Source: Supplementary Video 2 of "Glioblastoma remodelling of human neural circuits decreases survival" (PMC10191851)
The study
The authors use magnetoencephalography in patients with glioblastoma to map how strongly each part of the tumour is functionally connected to the rest of the brain. They take biopsies from regions of high (HFC) and low (LFC) functional connectivity, grow tumour cells from them, and compare how these cells interact with neurons.

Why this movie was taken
It is one of a set of live recordings of glioma cells added to human neuron organoids; this one uses LFC cells with no added factor. The organoid was made from human iPS cells (WTC11) driven to become neurons by inducible NGN2, and is labelled with GFP (green). The patient-derived LFC glioma cells are labelled with RFP (red). Single panel, spinning-disc confocal, 10× objective. The methods state one image every 10 min for 6 h from the start of co-culture, but the file has 73 frames, more than that gives, so the exact timing is unsure. No clock or scale bar is visible in the frames supplied.

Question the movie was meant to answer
How do LFC glioma cells behave around and within a neuron organoid over time, and does the amount of red signal within the organoid area change?

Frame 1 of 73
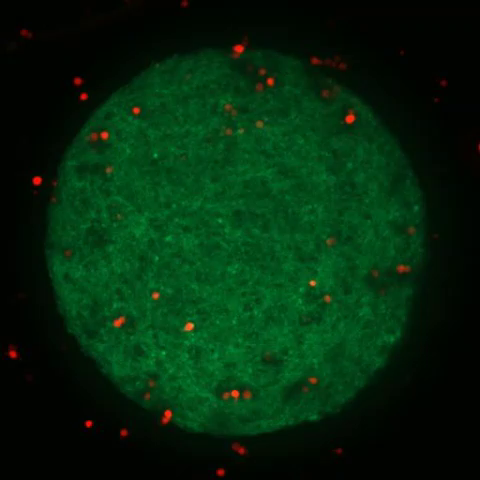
The organoid is a ball of human neurons made by forcing iPS cells through NGN2, a route that in other work yields mostly excitatory, glutamatergic neurons. Its GFP fills a dense felt of fine neurites crossed by brighter strands and points, with small dim gaps that are probably unlabelled or weakly labelled cells. The smooth, continuous rim suggests a compact, intact tissue.

The RFP-labelled LFC glioma cells have been added from outside. Glioma cells elsewhere invade by extending processes, gripping neurites and matrix, and pulling the cell body forward; neuronal activity can promote this through glutamatergic synapses and secreted factors such as neuroligin-3. The movie asks how far cells from weakly connected tumour do this without an added factor.

At the start, the glioma cells are scattered, single or in small clusters. Most are round and compact with no clear processes, as expected of freshly dissociated cells that have not yet spread or polarised. Some lie free in the medium, some touch the rim, and several dozen overlap the organoid. Overlap does not prove invasion: many probably rest on its surface, and the dimmer, blurred ones may simply lie outside the focal plane. This is the baseline for any later gain in RFP within the organoid area.

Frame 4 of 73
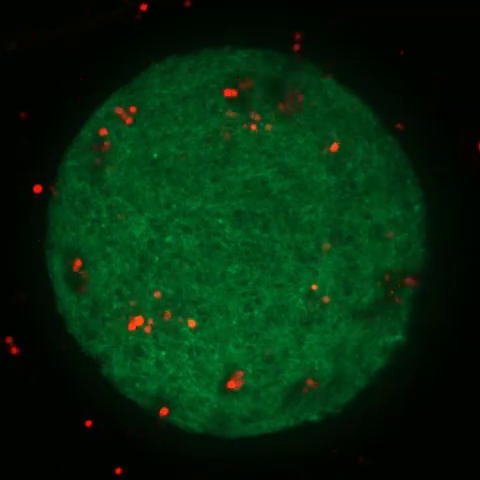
The glioma cells are gathering over the organoid and clumping, but transport rather than invasion probably brings most of them. Cells that sat at or just beyond the rim now lie inside its outline. One bright clump that came from the medium crossed the rim and joined the cells already over the neurons, covering many cell diameters in two frames. Glioma cells elsewhere crawl at tens of micrometres per hour, far slower than this at any plausible frame interval. Arrivals from several sides move inward while staying round and without visible processes, which fits settling or rolling, perhaps down a curved well floor, better than directed migration.

A few cells over the interior hardly move, so they have probably adhered. Dark patches in the neuronal GFP appear with arriving clumps, suggesting that cells or unlabelled material lie in front of the tissue and block its light; local displacement of neurites is less likely so soon. RFP within the organoid area is therefore rising mainly by arrival, and the neuronal tissue itself is unchanged.

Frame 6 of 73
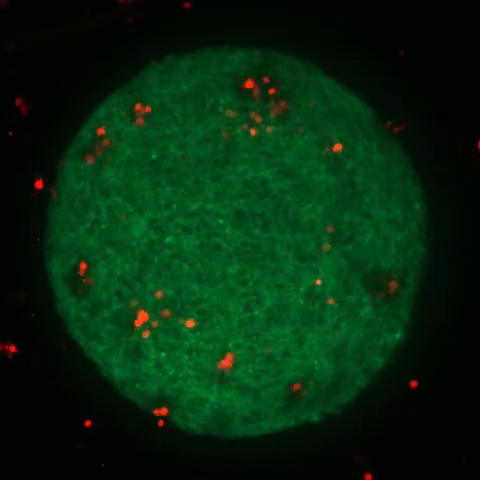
The glioma cells are still collecting over the organoid, and two populations are separating: cells already held in place and cells still being carried in. In the central group and on the side where the largest cluster sits, single cells keep nearly the same positions and only jostle against neighbours, probably because they have adhered to neurites or matrix, or to each other.

Nearer the edge, a dim cell travels several cell diameters inward, mostly in one step, then slows beside a stationary cell. A clump holds still for one frame, then jumps inward. Such start-and-stop travel by rounded cells fits sliding or rolling until something catches them better than steady crawling. New cells also gather at the rim, where a lone cell now has companions.

The dark patches shift or fade as clumps move, and GFP texture returns where a clump has left, which strengthens shading over torn neurites. No clear processes or burrowing are visible yet.

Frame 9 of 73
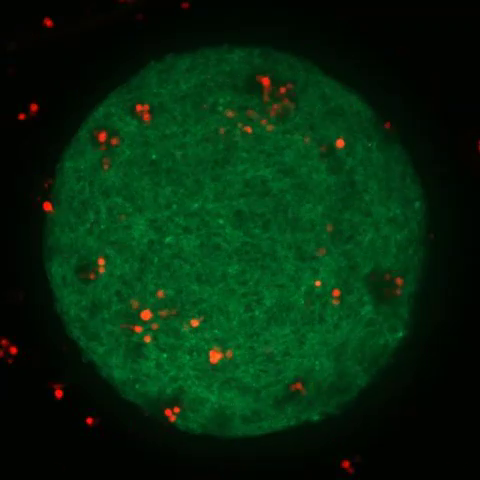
Some glioma cells that have settled on the organoid are now beginning to spread, the first sign of active cell behaviour. In the group that the bright clump from the medium had joined, a tight pair separates into two bodies, and one puts out a thin process toward the rim. A dim neighbour elongates in the opposite direction, and another cell grows a short spike. The longest process persists over two frames while its cell body barely moves, so motion blur is unlikely. Probably, adhesion to neurites or matrix now lets actin push out protrusions; the differing directions suggest probing rather than shared guidance. None of this shows entry into the tissue.

Passive delivery continues alongside. A round cell from the medium crosses the rim, covers many cell diameters in three frames and comes to rest beside a resident cell. Another reaches the opposite rim. The dark patch beside one small clump shifts inward with it, supporting shading by unlabelled material carried with the cells. RFP gain still mainly reflects arrival.

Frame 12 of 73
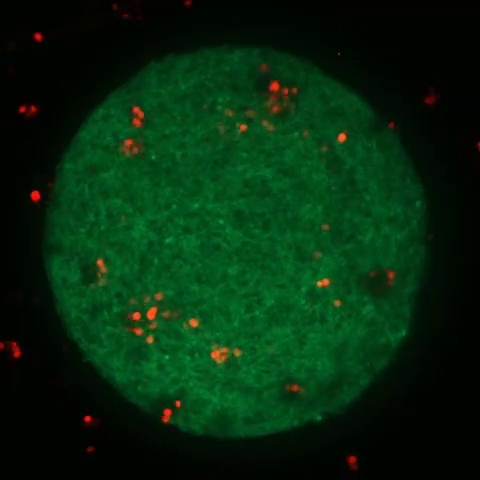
The glioma cells now show how far capture, rather than invasion, is still filling the organoid area. A cell or small clump in the medium crosses the rim within one frame, takes a much shorter step in the next, then nearly stops beside the group that had begun spreading. This braking fits passive transport ended by adhesion to neurites or resident cells. Adhesion is not assured: a bright cell resting at the rim drifts back into the medium, so inward delivery is not one-way.

Some settled cells remain active. The group's large round cell becomes oblong over two frames, probably spreading or pulled by a neighbour, and the process toward the rim persists. Another cell has largely lost its short spike, as expected if protrusions probe and retract. Across the organoid, one cell leaves its partner and closes on another in smaller steps; this could be crawling, though drift is possible. Elsewhere, loose cells compact into a clump while moving inward.

The neuronal felt is unchanged, and nothing shows entry.

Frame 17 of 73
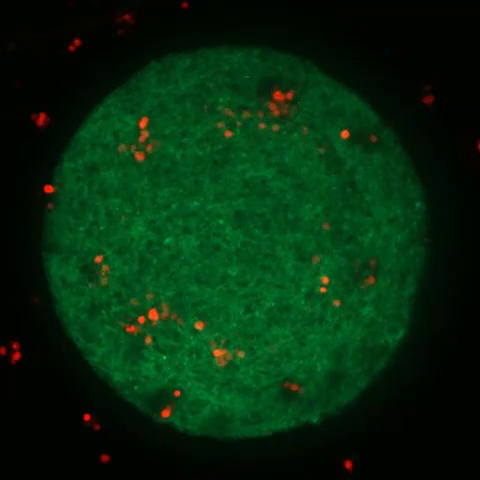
The settled glioma cells are now moving as individuals, which suggests that adhesion to neurites or matrix is starting to compete with cohesion within clumps. One compact clump opens into separate bodies mostly in a single frame; a second draws close, and the two settle into a stacked column with bodies spread at its base. The quick opening could partly be passive loosening, but the arrangement then persists.

Near the largest cluster, a pair gradually separates, and another cell moves about one or two diameters in small, same-direction steps, the best evidence so far for active crawling. In the group that began spreading, a cell with a process toward the rim shifts slightly that way, probably pulled by traction. Its large oblong neighbour rounds up again, so that earlier stretch was not lasting spreading.

Medium cells still reach the rim, and others slip inward, so RFP gain remains mostly arrival. This crawling may be along the surface; entry is not shown.

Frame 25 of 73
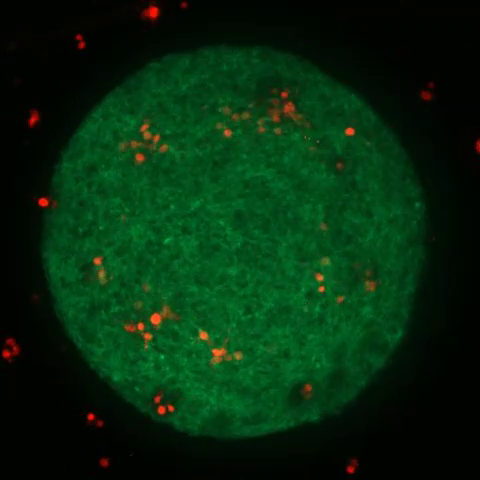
The glioma cells are loosening their clumps across the organoid, and this rearrangement now outweighs delivery: no clear new crossing of the rim from the medium occurs here. In the group nearest the rim cell, the stacked column opens step by step into separate bodies, and one of them moves about a diameter away from it, deeper over the organoid. Such gradual separation fits traction on neurites or matrix overcoming cell–cell adhesion, though passive loosening is not excluded. The largest cluster also spreads, losing its compact, bright pair and trailing a line of dimmer cells. The dimming could mean descent into the tissue, but leaving focus or no longer overlapping would look the same.

A lone cell shifts toward a separate, branching chain of cells and becomes teardrop-shaped, its narrow end facing the chain, probably through crawling or mutual pulling. Another lone cell, near the far rim, begins to send a faint RFP process outward.

Some passive movement persists: a dim cell slides inward with its dark patch, fastest at the end, and the bright rim cell slips along and slightly off the edge. Redistribution alone need not raise RFP within the organoid.

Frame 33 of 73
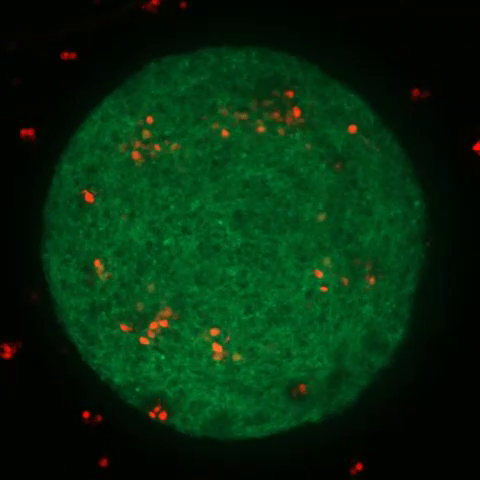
The glioma cells combine one more passive capture with slower, active rearrangement. The bright cell at the rim moves inward four or five diameters in one step, then holds its place while its outline changes from round to oblong to irregular. An abrupt stop followed by shape change fits adhesion and early spreading, and supports transport as the main source of new RFP here.

In the group that began spreading, the large round cell becomes two-lobed within a single frame, and over the next few frames two smaller bodies separate in its place. It was probably rounded for mitosis and divided, which could also explain its earlier rounding; two stacked cells sliding apart remains possible.

The teardrop-shaped cell closes about one diameter on the branching chain in small, consistent steps and joins it, strengthening the case for crawling. Meanwhile, the group nearest the captured cell keeps opening outward. Farther along the rim, a loose trio tightens and reopens while drifting toward the edge, so its hold is weak. Entry remains unproven.

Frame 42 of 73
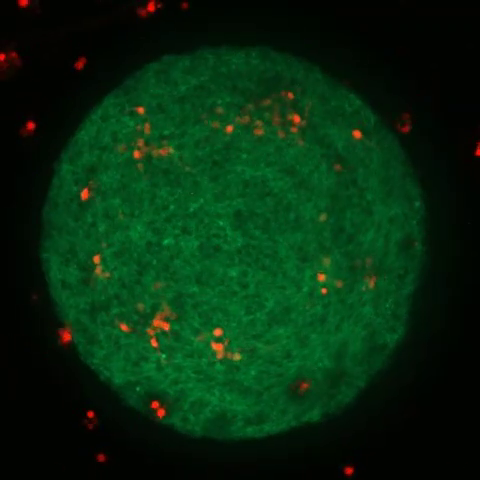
The settled glioma cells are now extending processes and, in places, moving along them, which fits traction better than drift. A lone cell near the rim, with a thin process reaching outward, shifts about a diameter along it. In the group that began spreading, the outermost cell changes from oblong across its row to elongated toward the rim, and a faint RFP process appears ahead of it. In the group that had opened as a column, the outermost cell moves one to two diameters outward, while others line up with a fine process, two to three diameters long, pointing inward. Opposing directions suggest local choices of neurite or matrix, not a shared attractant. In other settings glioma cells pull the nucleus along such processes by actomyosin contraction; probably the same happens here.

Passive delivery continues: a clump from the medium jumps several diameters, then slows and stops at the rim, while a weakly held trio tumbles at another edge. RFP is mostly redistributed; entry remains unproven.

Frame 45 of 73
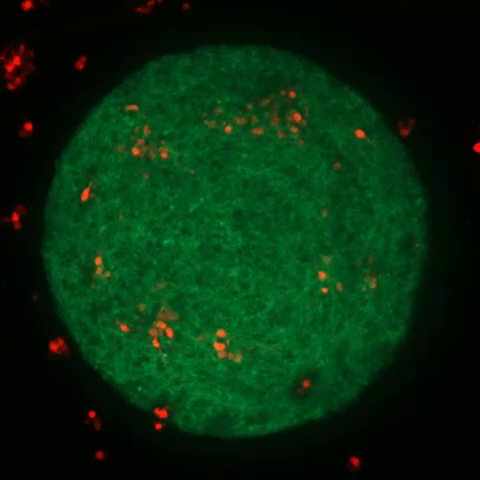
The settled glioma cells now show process-led movement most clearly: one sends a process out and its body follows. In the former column group, the outermost cell starts rounded with a faint process toward the rim, stretches along it over successive frames, and ends as a flat bar about one diameter farther out. Its neighbours shift little or the opposite way, so drift of the organoid cannot explain this. Probably the front grips neurites or matrix and actomyosin pulls the rear. In the same group, a dim cell separates inward, while two others draw together and round up, so no direction is shared.

A lone cell near the same rim, the late-captured one, sharpens into a spindle that lies along the rim rather than pointing into the tissue. The group that first spread opens into distinct rounded bodies.

The clump that had stopped at the rim backs into the medium, so its stop was not lasting adhesion; the weakly held trio also tumbles outward. RFP within the organoid probably falls slightly, although more clumps appear in the medium. Entry remains unproven.

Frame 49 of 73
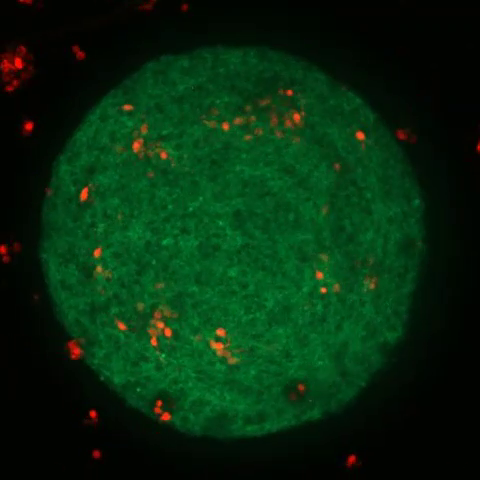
One settled glioma cell now separates from its neighbours steadily enough to support active crawling. In a small group near the rim, the brightest cell starts round against a dimmer partner, moves away by a little each frame, and lengthens along its path; the partner barely moves, so organoid drift cannot explain the gap. Probably adhesion to neurites or matrix and actomyosin contraction now overcome cell–cell contact. Elsewhere, a lone cell near the opposite rim stays oblong while its outward process shortens and a second, short one appears in another direction, fitting reversible probing. The late-captured spindle holds its place and length, so it is probably still anchored.

At the edge, a clump makes one large step from the medium to the rim, then holds for three frames and compacts. A loose trio tumbles inward with its dark patch, reversing its outward movement, while another medium clump moves away. Contact therefore remains weak and two-way. RFP over the organoid rises slightly at most, by delivery; entry remains unproven.

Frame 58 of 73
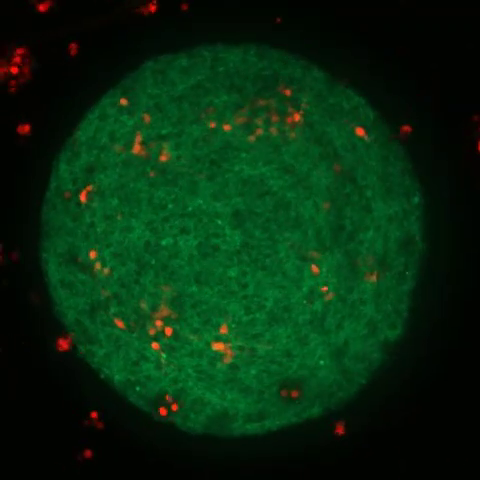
The settled glioma cells continue cycles of gripping, stretching and rounding, and capture at the edge no longer raises RFP over the organoid. Near one rim, an oblong cell bends into a crescent and keeps that shape over several frames, with its body almost stationary; probably one end holds while protrusion or a curved neurite path turns the other. A dim cell from the rim jumps about two diameters inward in one step, then holds beside it, again fitting passive delivery ended by adhesion. The nearby bar-shaped cell edges most of a diameter outward in small steps while shortening, and a dim neighbour also shifts outward, as expected of crawling with the rear drawn up. Across the organoid, the lone cell rounds up for a few frames, then lengthens again toward the rim, supporting reversible probing.

Contact at the edge remains weak: the trio and a pair tumble, the pair's dark patch moving with it. The clump that had compacted at the rim slips outward, so it was not firmly held, while another jumps close to the rim. Entry remains unproven.

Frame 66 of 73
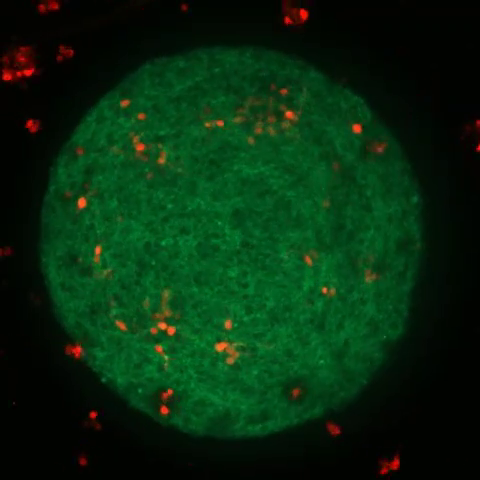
The settled glioma cells go through another grip-and-release cycle, and this time release comes with displacement. The crescent-shaped cell rounds up within two frames, leaving a dim fragment or neighbour where its curved end had been, then edges about half a diameter farther from it as a thin process reappears behind it. Probably that end lost its hold on neurites or matrix and cortical contraction drew the body together; the dim remnant could instead be a separate cell. Near the opposite rim, the oblong cell also becomes round and stays so, through retraction or perhaps pre-mitotic rounding, though no division is seen.

Others keep stretching: in a small group near the crescent cell, the brightest lengthens as it shifts inward, and a lone cell across the organoid moves inward about a diameter in small steps.

A medium clump crosses the rim, then slows just inside, and a dim cell probably does likewise elsewhere. RFP over the organoid therefore gains slightly, again by delivery; both lie shallowly in projection, and entry remains unproven.

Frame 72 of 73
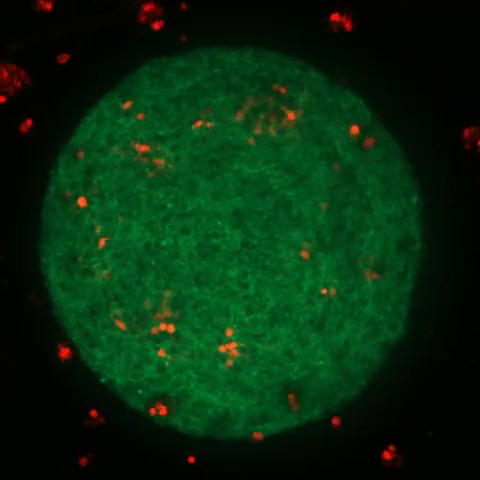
The settled glioma cells keep crawling locally, now with leading processes and neighbours drawing together. In the small group near the former crescent cell, the brightest cell moves about a diameter along the rim toward that cell in small steps, draws in its tail and becomes compact, then gains an RFP-positive extension or fragment on the side facing it. The former crescent cell stays round in place and does not divide, and neither does the rounded cell near the opposite rim, which slightly weakens the pre-mitotic reading. A pair near the largest cluster draws into one compact body, then stretches out again about a diameter away, as expected if contact pulls the cells together and renewed grip on neurites or matrix separates them. The largest cluster's dim cells rearrange into an arc, and a lone cell closes on the branching group.

At the edge, a blurred clump slides in one step to rest beside a resident cell, and a medium cell reaches the rim, while another clump slips off. RFP over the organoid therefore changes little. By now, LFC cells have adhered and crawled, but this projection still does not show entry into the intact neuronal tissue.

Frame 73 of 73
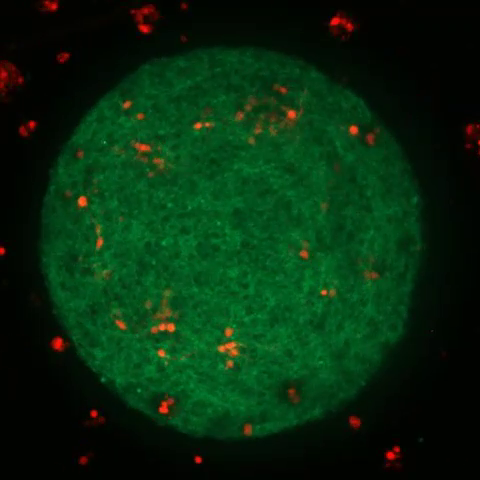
The settled glioma cells hold their ground over this last step while loosely attached cells still move, so the movie ends with adhesion and transport both at work. Near one rim, a cell that carried a short sideways process loses it and lengthens into line with a dim neighbour, with a fine RFP thread continuing past that neighbour. Probably the cell exchanged one grip for another along a neurite or the neighbour itself, though one frame cannot show that this lasts. Most anchored cells keep their positions, and two groups still hold long, thin processes.

At the edge, a clump rolls slightly inward with its dark patch and a rim cell slips inside, while another clump and a lone cell move outward. RFP over the organoid therefore barely changes. Overall, LFC cells raised it mainly by early arrival, then rearranged by local crawling. The neuronal felt stays intact, and invasion in depth remains unproven in this projection.

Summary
LFC glioma cells reached an intact ball of NGN2 neurons mainly by passive transport, then adhered and crawled locally. Times are frame numbers: 10 min intervals would make the movie about 12 h, while a 6 h recording would mean about 5 min per frame.

In frames 1–12, round cells and clumps slid over the rim in jumps too fast for crawling and stopped among resident cells, probably by adhering to neurites, matrix or one another. The first thin processes appeared by frame 9. From frames 17–33, clumps opened into separate cells, and one large round cell probably divided (frames 26–33). From about frame 42, settled cells extended processes, followed them with their bodies, rounded up and stretched again, probably through cycles of actin protrusion, adhesion and actomyosin contraction. Their directions differed, so no shared attractant is evident. Clumps at the rim kept arriving and leaving, and larger aggregates appeared in the medium. The neuronal GFP felt kept its texture and outline throughout.

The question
The movie answers it partly. Behaviour is clear: LFC cells collect, adhere, loosen their clumps, extend processes and crawl short distances (frames 9, 17, 42–45, 66–72). The area of bright RFP over the organoid roughly doubles by frame 13, mostly by arrival, then rises only about 3% by frame 73, as occasional gains are offset by losses. Separate RFP bodies keep increasing, from about 40 to 52 by frame 12 and 67 at the end, partly because clumps loosen. Focus and near-saturated cells limit both measures. Residence within the tissue is not shown, because overlap in this view cannot separate surface cells from embedded ones.

In the paper's companion movies, the same RFP area keeps rising after frame 13, by about 20% with HFC cells and 34% with LFC cells plus TSP-1, so an early plateau sets this movie apart. But those movies start with about two to four times as many visible glioma cells, and each is one organoid, so the difference cannot be pinned on cell type or TSP-1.

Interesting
First, settled cells form a broken ring and leave the organoid's centre nearly empty (frames 12–73): the inner quarter of its area holds about a tenth or less of the RFP. The HFC and TSP-1 movies also have sparse centres, so this is probably not specific to LFC cells. Cells rolling down a curved well may wedge where the gap beneath the organoid narrows; alternatively, adhesion or focus differs at the centre. Z-stacks and inert, cell-sized beads would test it.

Second, some clumps near the rim, with dark patches, stay rounded and tumble, while cells farther in spread (frames 33–73). Neuronal GFP beside cells near the rim is usually dimmer than its surroundings, whereas beside cells farther in it is nearly normal. The clumps may sit away from the neuronal surface or carry dead cells and debris that prevent contact. I am moderately confident of the difference. Viability dye, side-view imaging and integrin blockade would help.

Third, fine RFP processes two to four cell diameters long extend from several groups and from a lone cell near the rim (frames 25–50, 58 and 72). They could be probes along neurites or early tumour microtubes, known from other glioma work. Their presence is fairly sure, their identity is not. High-resolution imaging with membrane and neurite markers, plus calcium imaging with and without tetrodotoxin, would test neurite guidance, connectivity and dependence on neuronal activity.

